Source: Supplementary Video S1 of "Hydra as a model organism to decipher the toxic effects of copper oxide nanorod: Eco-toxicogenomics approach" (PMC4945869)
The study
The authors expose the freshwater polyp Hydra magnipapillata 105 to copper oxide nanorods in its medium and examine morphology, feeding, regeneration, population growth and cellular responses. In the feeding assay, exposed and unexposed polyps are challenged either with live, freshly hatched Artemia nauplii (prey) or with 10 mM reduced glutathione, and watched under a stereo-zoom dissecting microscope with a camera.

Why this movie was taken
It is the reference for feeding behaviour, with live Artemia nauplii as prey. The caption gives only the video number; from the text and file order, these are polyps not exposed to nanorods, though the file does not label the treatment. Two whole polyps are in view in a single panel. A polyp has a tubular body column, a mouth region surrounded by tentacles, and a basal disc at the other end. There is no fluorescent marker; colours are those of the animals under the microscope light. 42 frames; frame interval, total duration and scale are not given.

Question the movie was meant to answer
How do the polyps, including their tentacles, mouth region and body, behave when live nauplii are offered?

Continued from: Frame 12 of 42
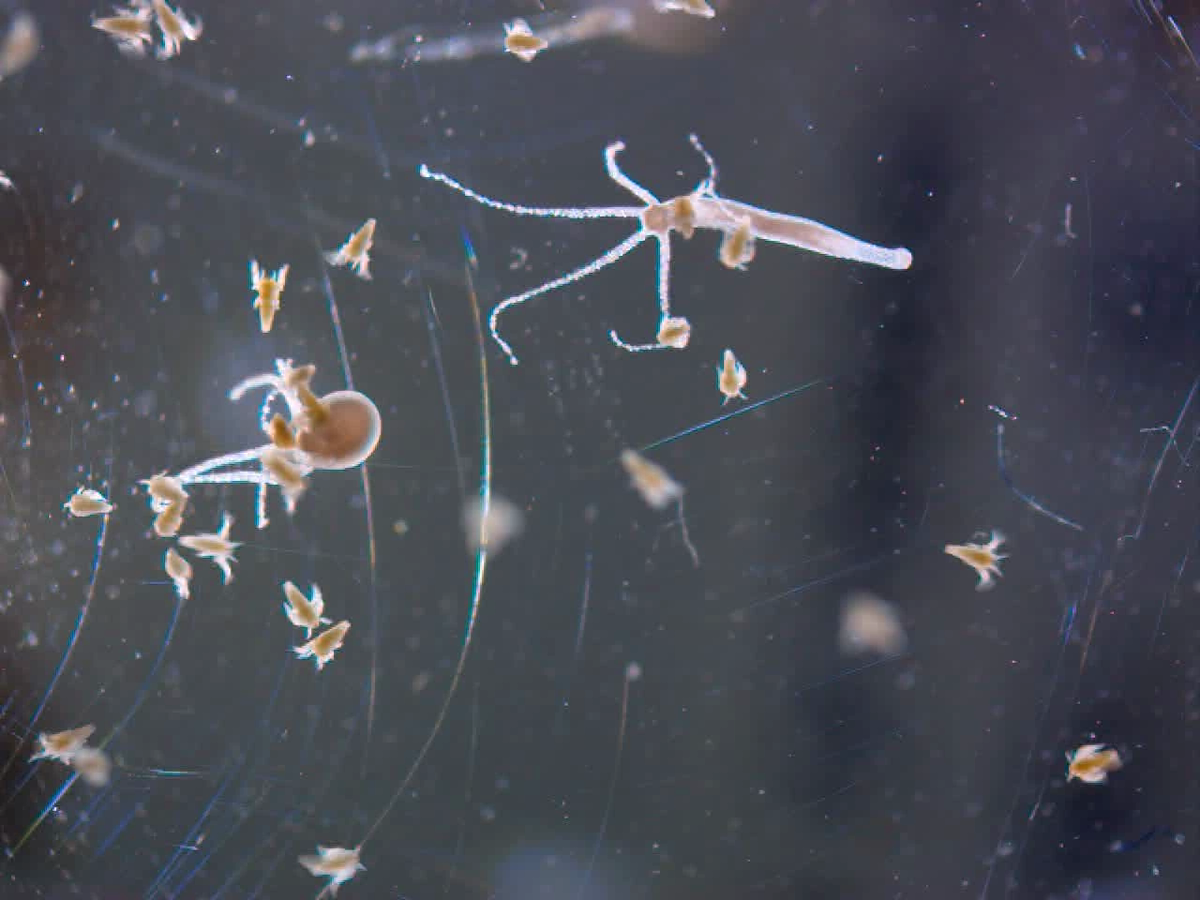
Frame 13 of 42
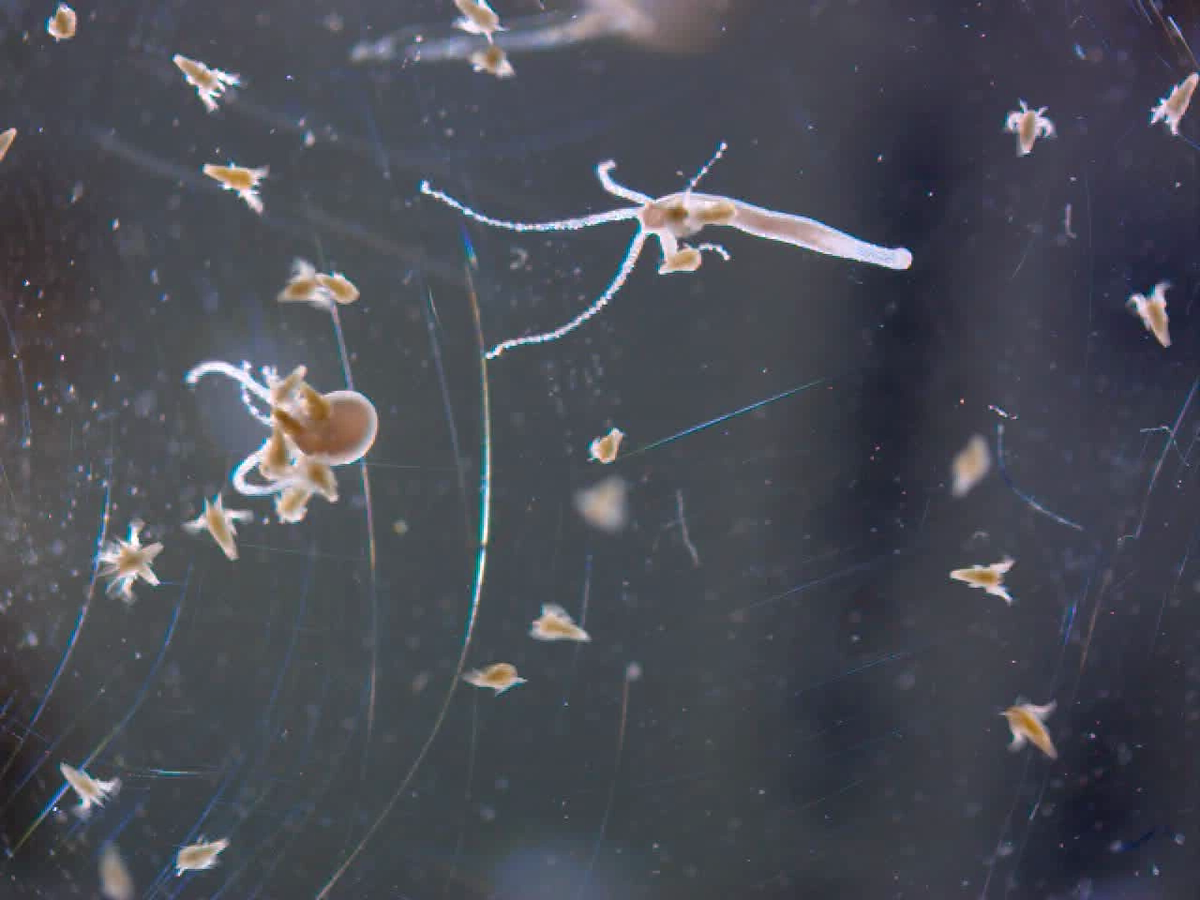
Both Hydra are now hauling prey in to the head. In the lower polyp, the two long arms that held nauplii at their ends no longer reach outward. One is bent into a tight loop back toward the oral end, and about six nauplii crowd around the tentacle bases. Longitudinal muscle processes probably shorten these arms, with stronger contraction on one side making the loop. This is the best sign so far of the inward bending that glutathione is known to evoke, although capture itself can also trigger contraction. The upper arched arm stays extended, so the response is not uniform across the tentacles.

The upper polyp's paused reeling has resumed: its loaded tentacle shortens sharply and brings its nauplius to less than half its former distance from the head, while its empty arms stay long. The nauplius that hung beside the column is drawn up against it, in line with the one at the head and with the folded arm's tip emerging between them, so that arm probably holds both. Both columns hold their shape, and neither mouth can be seen opening, so swallowing remains unproven.

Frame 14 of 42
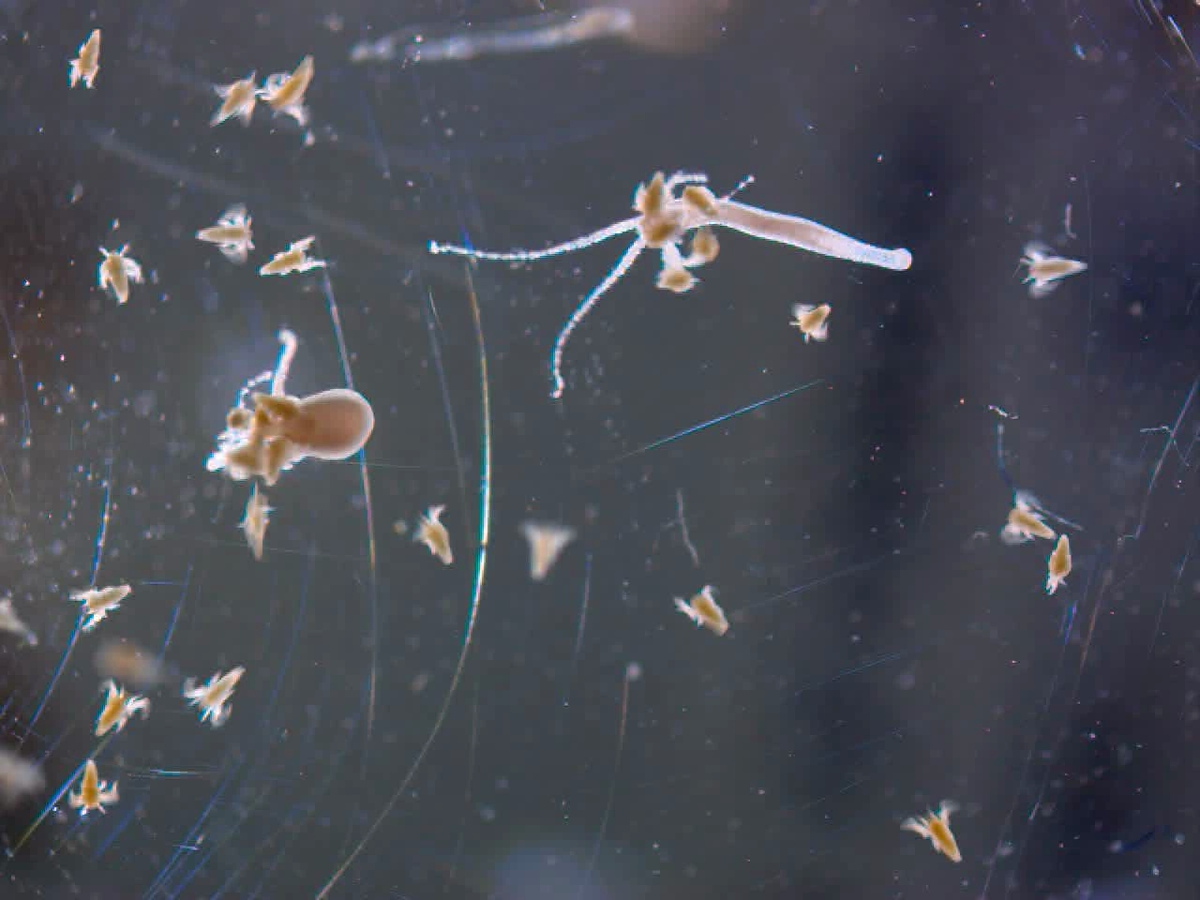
The lower Hydra has drawn most of its catch into one compact mass at the oral end, so gathering is nearly complete there. Its looped arm is no longer distinct, and several arms are now short, crumpled stubs packed around the nauplii, as expected from strong contraction of their longitudinal muscle processes. One upper arm stays out but has swung upright. The body now tapers into the prey-laden head, either because it has tilted back toward side view or because the column near the head has lengthened. The nauplius just below could be tethered or swimming past.

The upper Hydra is still recruiting prey: about five nauplii now lie at or near its head, two more than before. One of them sits on the outer part of the arm being reeled in, beyond the nauplius at its kink, so a single tentacle seems to hold two prey. A short upper arm has curled over toward the column, while the downward empty arm swings and shortens slightly. The nauplius at the kink comes no closer, so hauling is again intermittent. The upper column remains extended, and no mouth opening or swallowing is resolved.

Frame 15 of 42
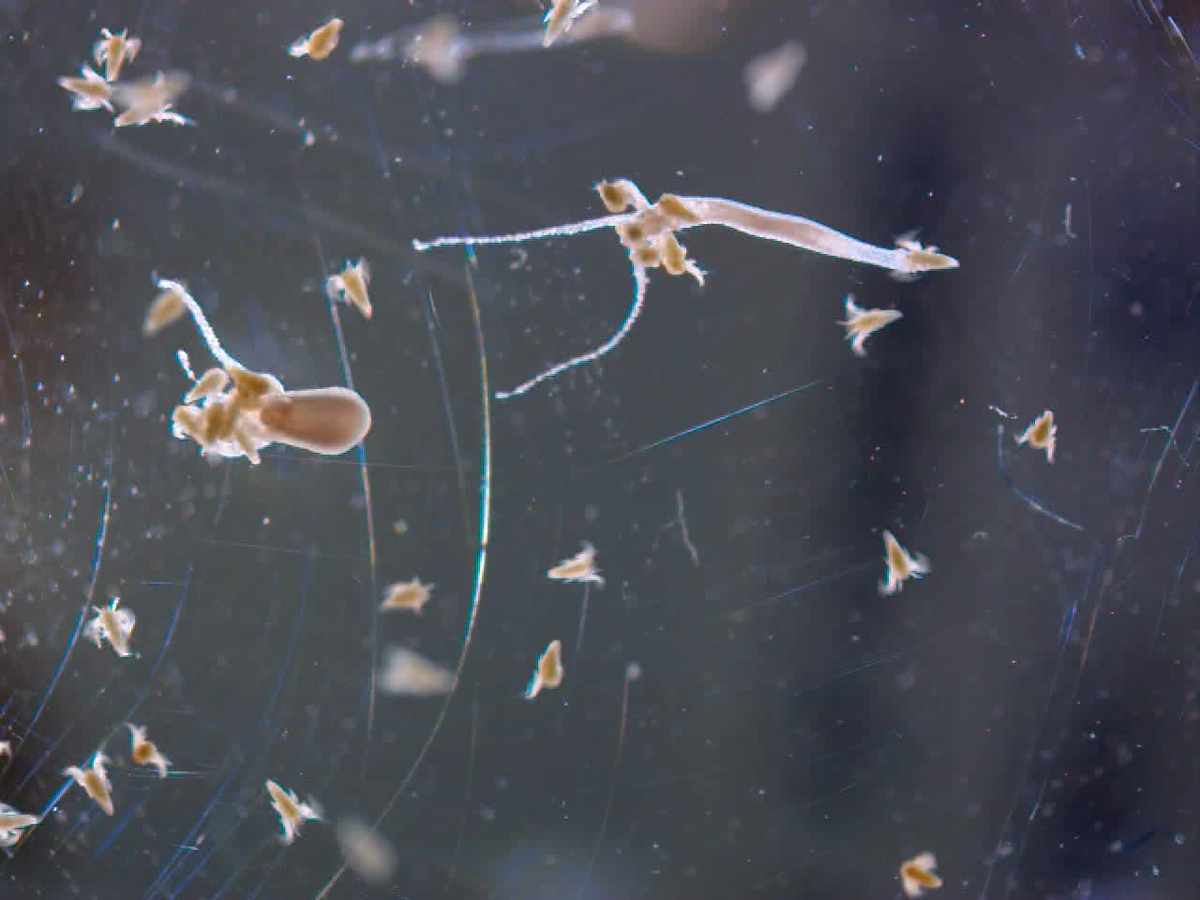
Both Hydra now hold their catch at the head while empty arms stretch out again, so each tentacle's contraction is at least partly under local control. In the lower polyp, the nauplii remain packed among crumpled arms, but the upright upper arm has become thinner and about twice as long, probably as its longitudinal muscle processes relax. The blurred nauplius beside its tip lies at another depth, so contact is doubtful. The nauplius below the head has left that spot; it either swam off or joined the mass. The body now looks longer, by stretching or further turning into side view.

The upper Hydra has drawn its reeled nauplius in among the others, forming a tighter cluster at the head. A short upper arm hooks around another nauplius, a likely hold, while the two empty arms stay long, one lengthening as it sweeps outward. The nauplius overlapping the basal disc causes no withdrawal and may simply be passing. Neither mouth is resolved, so swallowing remains unproven.

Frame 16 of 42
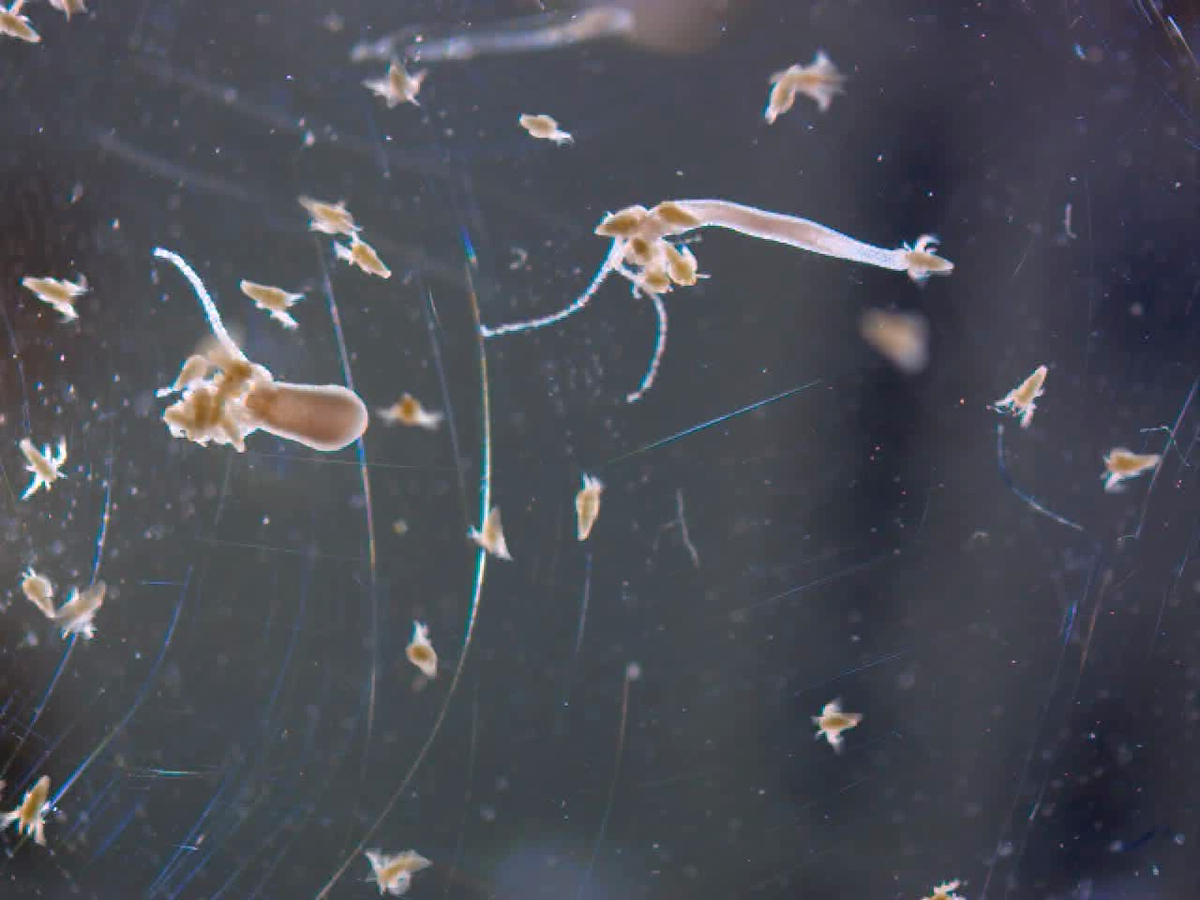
The upper Hydra is now drawing in its empty arms as well as holding its catch. Both long tentacles shorten by roughly a quarter to a third and swing down closer together, probably as longitudinal muscle processes contract more strongly on one side. Because neither arm carries visible prey, this could be the feeding response spreading beyond the loaded arms, as glutathione is known to evoke, but a spontaneous contraction or a tilt out of plane would look similar. The hooked short arm's nauplius has moved in against the head cluster, strengthening the case for a capture. The nauplius at the basal disc stays there while the free swimmers redistribute, so it is probably stuck, not passing as I suggested; the proteinaceous glue that basal disc cells secrete [PMC5080974] could hold it.

The lower Hydra keeps its packed catch with little change. Its upright arm stays extended and the blurred nauplius beside the tip is gone, so that was not a lasting capture. Neither mouth is visible, and the prey clusters are not clearly shrinking, so swallowing is still unproven.

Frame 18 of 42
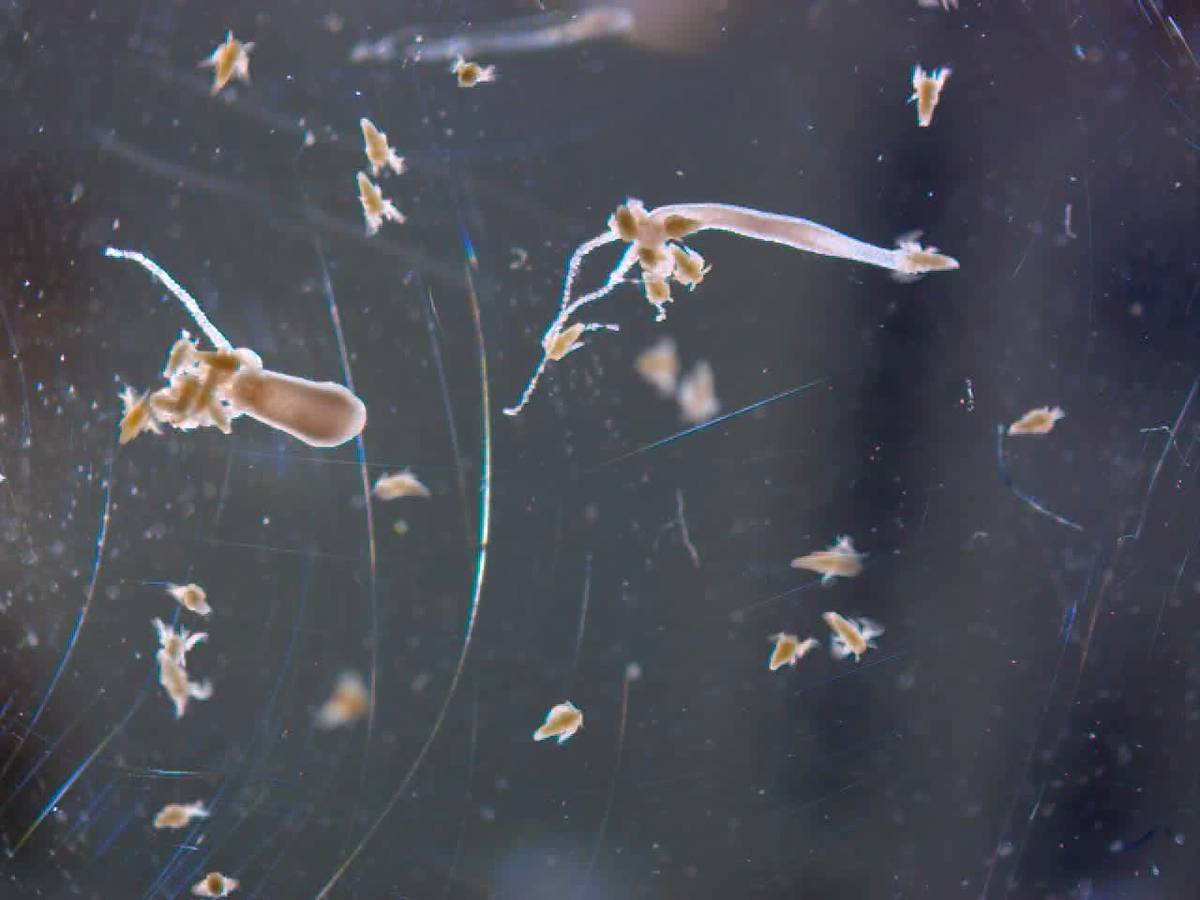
The upper Hydra is still hunting while it holds prey at its head. Its shorter free arm first curled around a nauplius near the tip, then swung outward and straightened. The nauplius now lies where this arm meets the longer one, with the arm's tip projecting beyond it. Staying with a moving tentacle makes capture likely, and discharged nematocysts probably hold it; the swing could be active bending or the struggling prey pulling. Whether the longer arm is also attached is unclear. Both arms reach out again, which weakens my suggestion that a feeding contraction was spreading to the empty arms. About five nauplii remain around the head, with more pale head tissue now exposed between them, but no mouth opening is resolved.

The nauplius at the basal disc shifts slightly yet stays put, supporting attachment there.

The lower Hydra keeps its packed prey and slightly lengthens its free arm as it leans outward. A new nauplius touches or overlaps the outer edge of the mass, too recently to call a capture. Swallowing remains unproven in both.

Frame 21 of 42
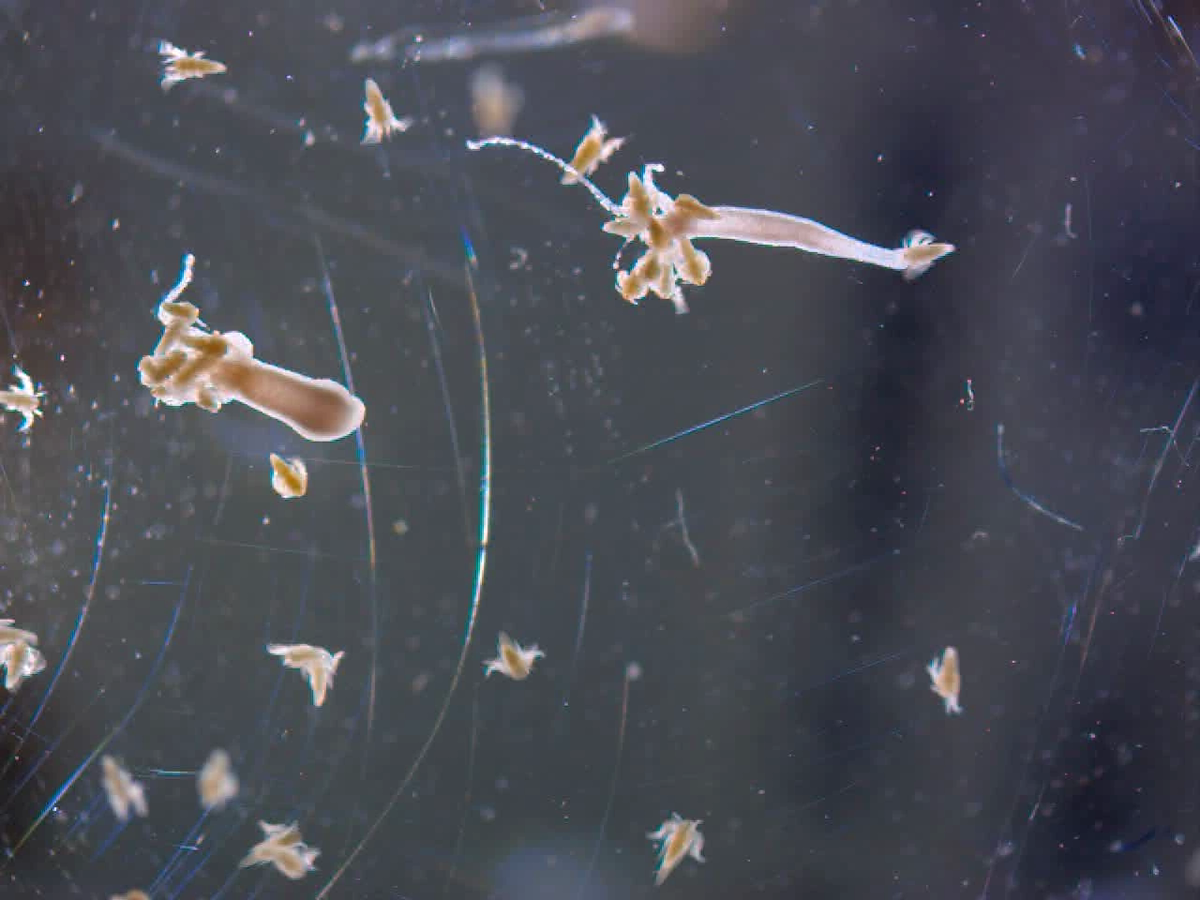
Both Hydra are still catching prey with their free arms while holding earlier catches at the head, so a loaded head has not stopped the hunt. In the upper polyp, the two long arms separate and the nauplius stays with the shorter one, showing that only this arm held it. That arm then contracts in steps until it no longer reaches outward, and the head cluster gains a nauplius, very probably the same one. The empty long arm swings to the opposite side of the head; a new nauplius overlies its shaft, too recently to call caught.

The lower polyp probably adds one too: a nauplius meets its free arm and stays beside it as the arm shortens by about half and kinks there, as expected if nematocyst discharge is followed by local longitudinal muscle contraction. The nauplius at the mass's outer edge did not stay, so that was no lasting capture. The column lengthens by about a tenth and narrows by a similar share behind the head; turning alone would not thin a tube, so circular endodermal muscle processes are probably squeezing it. The prey at the upper basal disc remains attached. Neither mouth is resolved, so swallowing is still unproven.

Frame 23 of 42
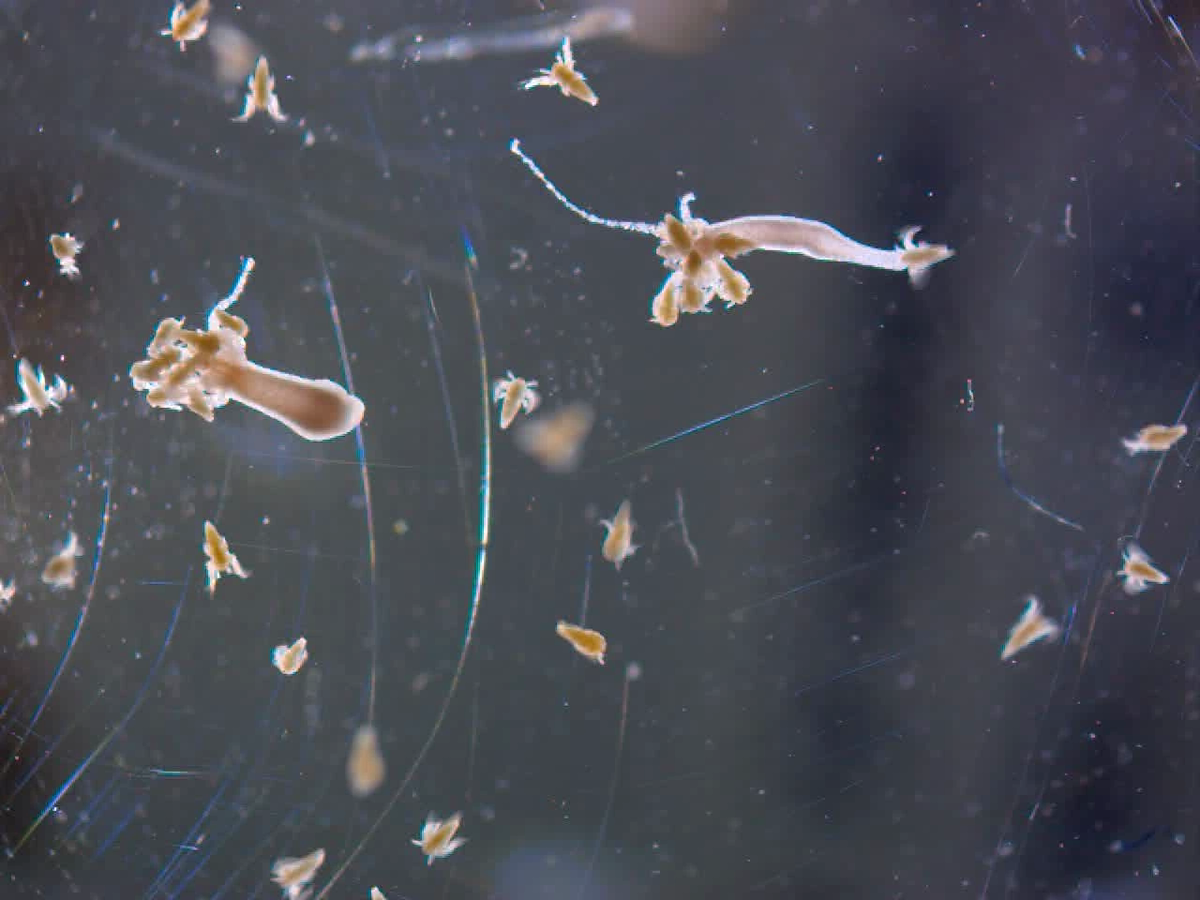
The upper Hydra is pulling its loaded head back toward its fixed basal disc. The head shifts by roughly a tenth of the polyp's length, while the column bows and thickens slightly, as expected if longitudinal ectodermal muscle processes shorten it a little. Some of the change is bending, and no prey-like bulge appears inside, so this is not evidence of swallowing. Its long arm sweeps on without the nauplius that overlapped it, so that contact was not a lasting capture. The arm stays extended, still available for hunting. The nauplius at the basal disc remains attached.

The lower Hydra swings its free arm across the head toward the column side. The arm first curls and shortens, then partly straightens, and the nauplius at its kink moves with it, which strongly supports capture by discharged nematocysts. The other loaded arms spread slightly, making the packed prey look looser. The lower column goes on lengthening and thinning behind the head, each by nearly a tenth, while its basal end stays broad, and neither mouth is resolved.

